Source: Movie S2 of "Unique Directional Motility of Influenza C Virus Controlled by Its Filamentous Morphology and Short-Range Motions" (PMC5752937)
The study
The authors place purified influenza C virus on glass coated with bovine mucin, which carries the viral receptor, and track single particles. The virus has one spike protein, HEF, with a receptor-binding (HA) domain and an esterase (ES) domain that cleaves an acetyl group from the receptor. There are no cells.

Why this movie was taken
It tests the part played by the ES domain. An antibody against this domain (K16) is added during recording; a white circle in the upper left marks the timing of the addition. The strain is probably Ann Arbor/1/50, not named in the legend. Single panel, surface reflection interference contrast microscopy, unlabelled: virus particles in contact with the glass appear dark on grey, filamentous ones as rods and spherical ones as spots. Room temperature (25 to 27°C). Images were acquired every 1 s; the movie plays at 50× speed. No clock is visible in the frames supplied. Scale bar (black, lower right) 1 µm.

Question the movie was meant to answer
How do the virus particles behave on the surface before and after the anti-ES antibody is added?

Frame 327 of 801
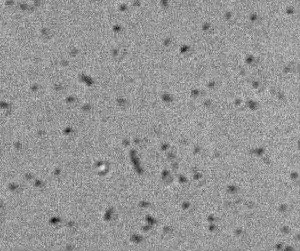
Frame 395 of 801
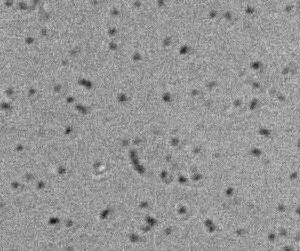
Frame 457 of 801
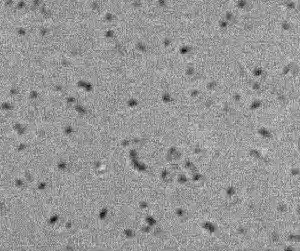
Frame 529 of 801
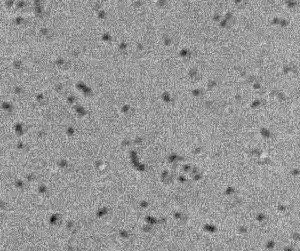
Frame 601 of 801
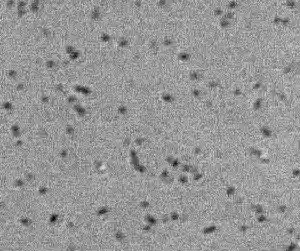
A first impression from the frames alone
A firmly held virion stands still for minutes after K16, then restarts and creeps in a straight line. Seen: this spot hardly shifts from about frame 321 to 481. From about 503 to 755 it creeps some 0.5-0.6 µm in a nearly straight line away from the upper edge, staying dark, then almost stops. Other spots, such as the long-lived one midway to the right edge, do not share the motion, so it is not drift. The restart comes more than 6 minutes after antibody addition, with no visible loss of contact. Inference: arrest by K16 may be reversible for single virions, for example by antibody dissociating, residual esterase eventually clearing the receptors under the virion, or a local pin breaking. The straight path is hard to explain by random unbinding alone. It is slow enough to be missed by the 0.2 µm in 48 s threshold used in the summary.

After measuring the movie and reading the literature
Antibody-slowed flu C particle stops, then creeps straight
One influenza C particle, recorded after an antibody against its receptor-cutting enzyme was added, crept, stood still for about three minutes and then crept about 0.55 µm in a straight line at the same slow speed as other treated particles; whether the antibody caused the pause could not be tested.

The cause of this pause cannot be tested with these movies: the recording before K16 lasts only 124 s, only one movie has K16, and only 8 untreated AA tracks are long enough to compare. What follows concerns one particle.

The motion is real. With sub-pixel tracking and correction by immobile neighbours, a dark influenza C particle moved about 40 nm in 160 s, then 577 nm in 256 s at 2.4 nm/s, and almost stopped again. The breaks fall at frames 485 and 723. The run is straight to 7 nm rms, and steps of the same size in random directions never gave such a path in 200,000 trials. Neighbours stay put and a kymograph shows one continuous spot.

The first reader's story changes. The particle was not halted by K16 and later freed. One to three minutes after the antibody it was creeping at about 2.6 nm/s; it paused for about three minutes and resumed at the same speed, 75-80 degrees off its earlier heading. Before frame 167 it overlaps another particle, so its earlier identity is unsure.

Speed argues against escape from the antibody. Moving tracks had a median of 7.1 nm/s before K16 (20 tracks) and 2.5 nm/s after it (69 tracks); the target lies in the middle of the second group. Against this, movers of the Taylor strain without antibody were as slow (2.6 nm/s, 7 tracks), and one of 10 untreated AA movers was slower than the target, so slow speed alone does not prove K16 is acting.

Is it repeated? The same move-pause-move detector found 8 of 103 long tracks after K16, of which about 4 look convincing, and 0 of 8 in S6 and 0 of 17 in S7. These counts do not show that K16 causes the pauses. Near onset the spot's axis turns about 18 degrees and its contrast falls about 18%, but immobile spots show similar changes.

The inference is stop-and-go crawling with partly blocked esterase: bonds hold the particle until enough are released. A local pin may be the trigger. The paper already says K16 slows movement without detaching viruses; its Fig. 2D marks two filaments and plots no tracks, and Figs. 4 and 6 have no K16 group. Influenza A work proposes alternating tight and loose binding. What remains new is one clean pause and restart under K16. Longer recordings before and after K16, at several doses, would be the deciding test.

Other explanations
1. Ordinary AA pausing that K16 did not cause: compatible with the reading above; not separable, since 0 of 8 untreated AA tracks is too few. The paper says crawling includes an 'unmoving state'.
2. A local pin breaks (residual tether, mucin clump), perhaps with a small turn of the body: about 15%. For: axis turn and contrast fall near onset. Against: immobile spots show similar changes. May be the trigger within the main reading.
3. True reversal of K16 on this virion: about 8%. For: late restart. Against: speed never recovers, and it was creeping 1-3 min after addition. Occupancy is unseen, so not excluded.
4. Flow or a push: about 2%; neighbours still, no contact seen at onset.
5. Replacement or linking error, frames 190-801: under 2%.
6. Drift: under 1%. Random walk for the run itself: under 1%.

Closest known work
Nearest: PMC5752937 (source, opened): same movie, reports slowing without detachment and directional AA motion. Left as new: one measured pause/restart track under K16, and the track-level speed change.
PMC5366856 (passages opened): influenza A alternates tight and loose binding, the enzyme starts motion; an NA mutant with about a third of the activity still moves. Differs: random walk, and zanamivir stops motion completely.
PMC6107293 (passages opened): enzyme-driven rolling of attached influenza A, mainly bulk. Differs: no single pauses.
PMC6516830 (passages opened): ratchet-like persistent motion of filamentous influenza A, mobile and non-mobile groups. Differs: no restart under inhibition.
PMC10214370 (passages opened): mobile and immobile influenza A populations on receptor gradients. Differs: no switching under inhibition.
PMC11302929 (passages opened): paramyxovirus HN particles, burnt-bridge view; bulk assays.

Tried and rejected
Drift, replacement, linking error and random walk were rejected for this spot. A first detector gave 22 of 123 tracks in S2 (S1 0 of 31, S6 1 of 14, S7 1 of 31); several were artefacts (near 210,227 a second particle carried the track; near 237,199 the dark neighbour stays put), the S6 hit is a brief jump, and the S7 hit was not confirmed by the stricter detector. The stricter one gave 8 of 103, but splitting the same movie at frame 400 gave 0 of 63 and 4 of 84, so it depends on window and track length. 'Keeps its old heading' failed: 75-80 degrees off. Earlier window-based fractions (0.51 and 0.27) overlapped windows and were replaced by track counts, which show a much smaller fall in movers (20 of 39 to 69 of 145). Straight runs (200 s, over 300 nm, straightness at least 0.95): 7 tracks after K16, 0 in S6 and S7; too few long untreated tracks to compare. In a check the fitted amplitude hit its bound; contrast values are from a check.

